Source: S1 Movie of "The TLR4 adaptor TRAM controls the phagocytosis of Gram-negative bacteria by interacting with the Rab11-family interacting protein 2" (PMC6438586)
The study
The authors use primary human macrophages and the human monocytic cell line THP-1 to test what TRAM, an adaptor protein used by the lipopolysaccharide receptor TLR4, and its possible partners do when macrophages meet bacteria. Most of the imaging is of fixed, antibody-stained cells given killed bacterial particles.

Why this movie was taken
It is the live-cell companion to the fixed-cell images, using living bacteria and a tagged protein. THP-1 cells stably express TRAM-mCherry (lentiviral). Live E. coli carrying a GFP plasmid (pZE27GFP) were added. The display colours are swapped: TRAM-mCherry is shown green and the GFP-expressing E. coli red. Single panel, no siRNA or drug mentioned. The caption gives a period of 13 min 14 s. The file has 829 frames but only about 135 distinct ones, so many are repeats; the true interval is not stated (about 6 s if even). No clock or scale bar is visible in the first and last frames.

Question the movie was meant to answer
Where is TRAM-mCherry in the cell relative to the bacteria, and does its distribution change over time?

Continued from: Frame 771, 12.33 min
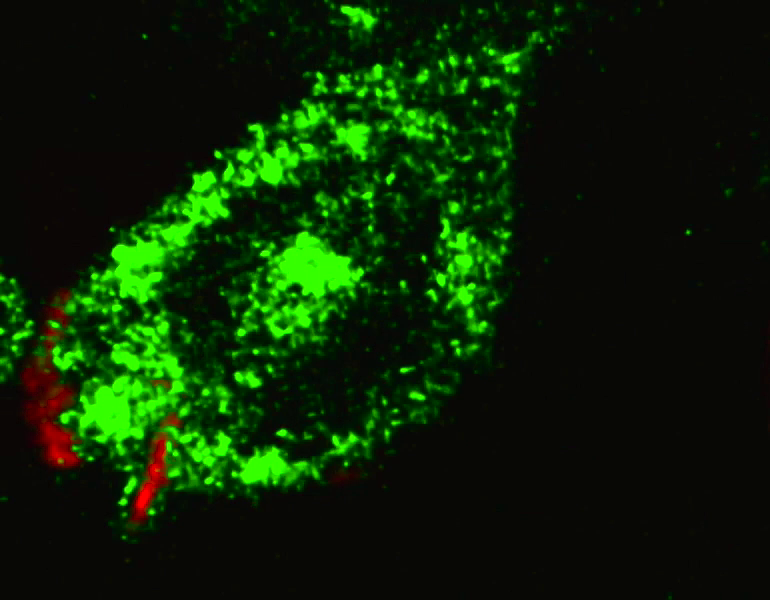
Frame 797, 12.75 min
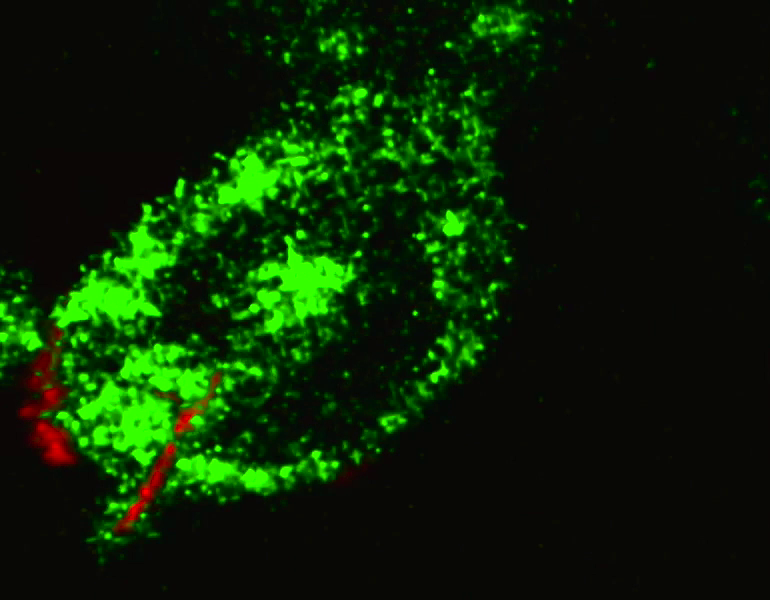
The macrophage is extending TRAM-bearing membrane along and beyond its flank bacterium, now the movie's strongest candidate for phagocytic uptake. TRAM spots reach past the outer tip and form a small, ragged protrusion around it by 12.75 min, so the extension I first saw at 12.33 min has persisted. This fits an advancing cup, though the signal is still discontinuous.

The bacterium's visible length nearly doubles in about 0.3 min, reaching roughly four short-rod lengths by 12.61 min, mostly inward, while its outer tip stays in the protrusion. Growth cannot be that fast, so it is probably a filament or end-to-end chain tilting into the focal plane rather than a single rod being pulled in. A faint short rod near its inner end, seen from about 12.2 min, stays in place beside it once the filament straightens, so it is probably a separate bacterium. The inner part borders the flank TRAM pool, which breaks up at 12.48 min, regathers and joins neighbouring patches, mainly on one side of it.

The nearest cortical pool also shifts along the margin to the clump's upper end, probably by endosome movement or edge compaction. The lower-border pool spreads into a strip, and the central pool keeps its central place, with no visible traffic to the bacteria.

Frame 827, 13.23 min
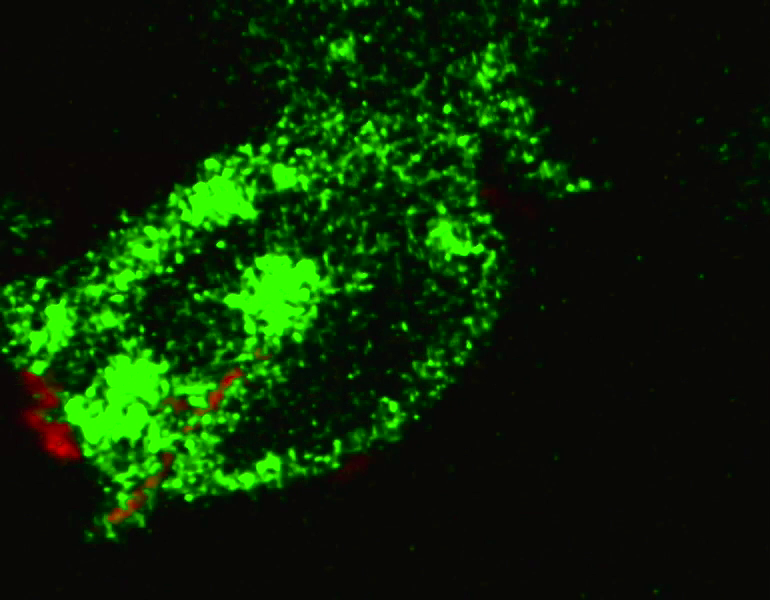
The macrophage is bringing TRAM-bearing membrane across its flank filament, giving the movie's best evidence of uptake in progress. By 13.07 min TRAM spots line both sides along most of the filament and overlap its middle, which splits into an inner and an outer segment by 13.15 min. Membrane probably passes over it, or it bends out of focus; the outer end stays in the small protrusion, so any cup is incomplete and its coat patchy.

The short second bacterium, deep in the flank beside the filament, lies against the TRAM pool, which condenses by 13.23 min. The central pool also becomes compact and sits closer to the filament's inner tip, with TRAM spots in the gap from 13.15 min. This softens my "no visible traffic" reading, though no vesicle can be followed across. The image has also become brighter and noisier in the green-displayed TRAM channel, so scattered spots alone are weak evidence.

At the far edge, a bacterium appears by about 13.07 min near the site of the earlier notch contact, and the upper lobe sends a thin TRAM-positive protrusion past it by 13.15 min, probably a ruffle seen edge-on. The bacterium then fades without enclosure. TRAM thus ends the movie concentrated near the bacteria, but a closed phagosomal coat is never shown.

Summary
THP-1 macrophages sense LPS through TLR4, and TRAM links that receptor to TRIF. From other work, this branch signals from endosomes or phagosomes, and Rab11-positive vesicles can carry TRAM to phagosomes (PMC7904555). Here one fully visible cell starts with most of its TRAM-mCherry in a large compact store, probably the Golgi/recycling region (0.00 min). From about 1.7 min, as bacteria arrive, the store loosens. By 3.84 min TRAM occupies a cortical band, a central pool and smaller clusters, while the ruffling margin contacts bacteria on two sides. From about 7.3 min the cell rounds, and its body moves toward a flank where a clump stays fixed; the distance from central pool to clump falls by more than a third by the end. A bacterium at the far edge appears beside a TRAM patch that was already there (5.5–6 min). The patch loosens and re-forms, and TRAM gathers around the bacterium at about 10.4–10.8 min as its GFP fades. A flank bacterium is held, slides almost outside (8.7–9.3 min), then moves back into the border from about 10.7 min. From 12.3 min TRAM-bearing membrane extends along it, probably as a phagocytic cup. By 13.23 min a dense TRAM pool lies beside it, but closure is not seen.

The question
The movie answers partly. TRAM's distribution clearly changes: one store (0.00 min) becomes a cortical band plus a central pool (3.84, 8.10 min), then several pools, with a dense one at the bacteria-holding flank (13.23 min). TRAM lies beside bacteria at the far edge (8.10, 10.57 min), around two rods at the lower border (8.5–10.2 min), and on both sides of the flank filament at the end, the best evidence for TRAM at an uptake site. No bacterium acquires a stable, closed TRAM coat. Other bacteria keep long contact without a TRAM pool, as in the upper notch (9–11 min). The movie does not show that bacteria cause the redistribution: there is one cell, apparently one focal plane, and no bacteria-free control, and pools also form away from bacteria or before one appears. Part of the shift toward the flank is movement of the whole cell body. The TRAM image also gets brighter and noisier late on, so a rise in scattered spots need not be new TRAM. The source of the TRAM near bacteria cannot be traced.

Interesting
1. TRAM pools condense and disperse within about a minute, sometimes without visible bacterial contact (upper lobe, 10.17–11.34 min). Endosome clustering may be constitutive, or triggered by soluble LPS. I am fairly sure of the dynamics, not of the cause. Imaging without bacteria, with purified LPS, and with microtubule inhibitors would test this.

2. The central pool persists from about 2.3 min to the end while cortical pools rearrange, and it travels with the cell body toward the bacteria-holding flank. It may be a centrosome-anchored recycling compartment, distinct from the cortical endosomes. I am confident of the persistence and movement, but unsure of the identity. Rab11, Golgi, centrosome and nuclear markers in live z-stacks, with photoactivatable TRAM, would show its identity and whether it supplies bacteria.

3. The flank bacterium, probably a filament or chain about four short-rod lengths long, stays attached by one end, slips outward and re-enters. Its changing visible length is probably tilt, but both ends move inward from about 10.7 min, so some of the re-entry is real. Other work finds that filament uptake depends on attachment at a pole and that long E. coli are engulfed less well (PMC11410268). Confidence in uptake here is low to moderate. Volumetric imaging with a membrane marker, comparing short and filamentous E. coli, plus antibody labelling of exposed bacterial surface, would test it.

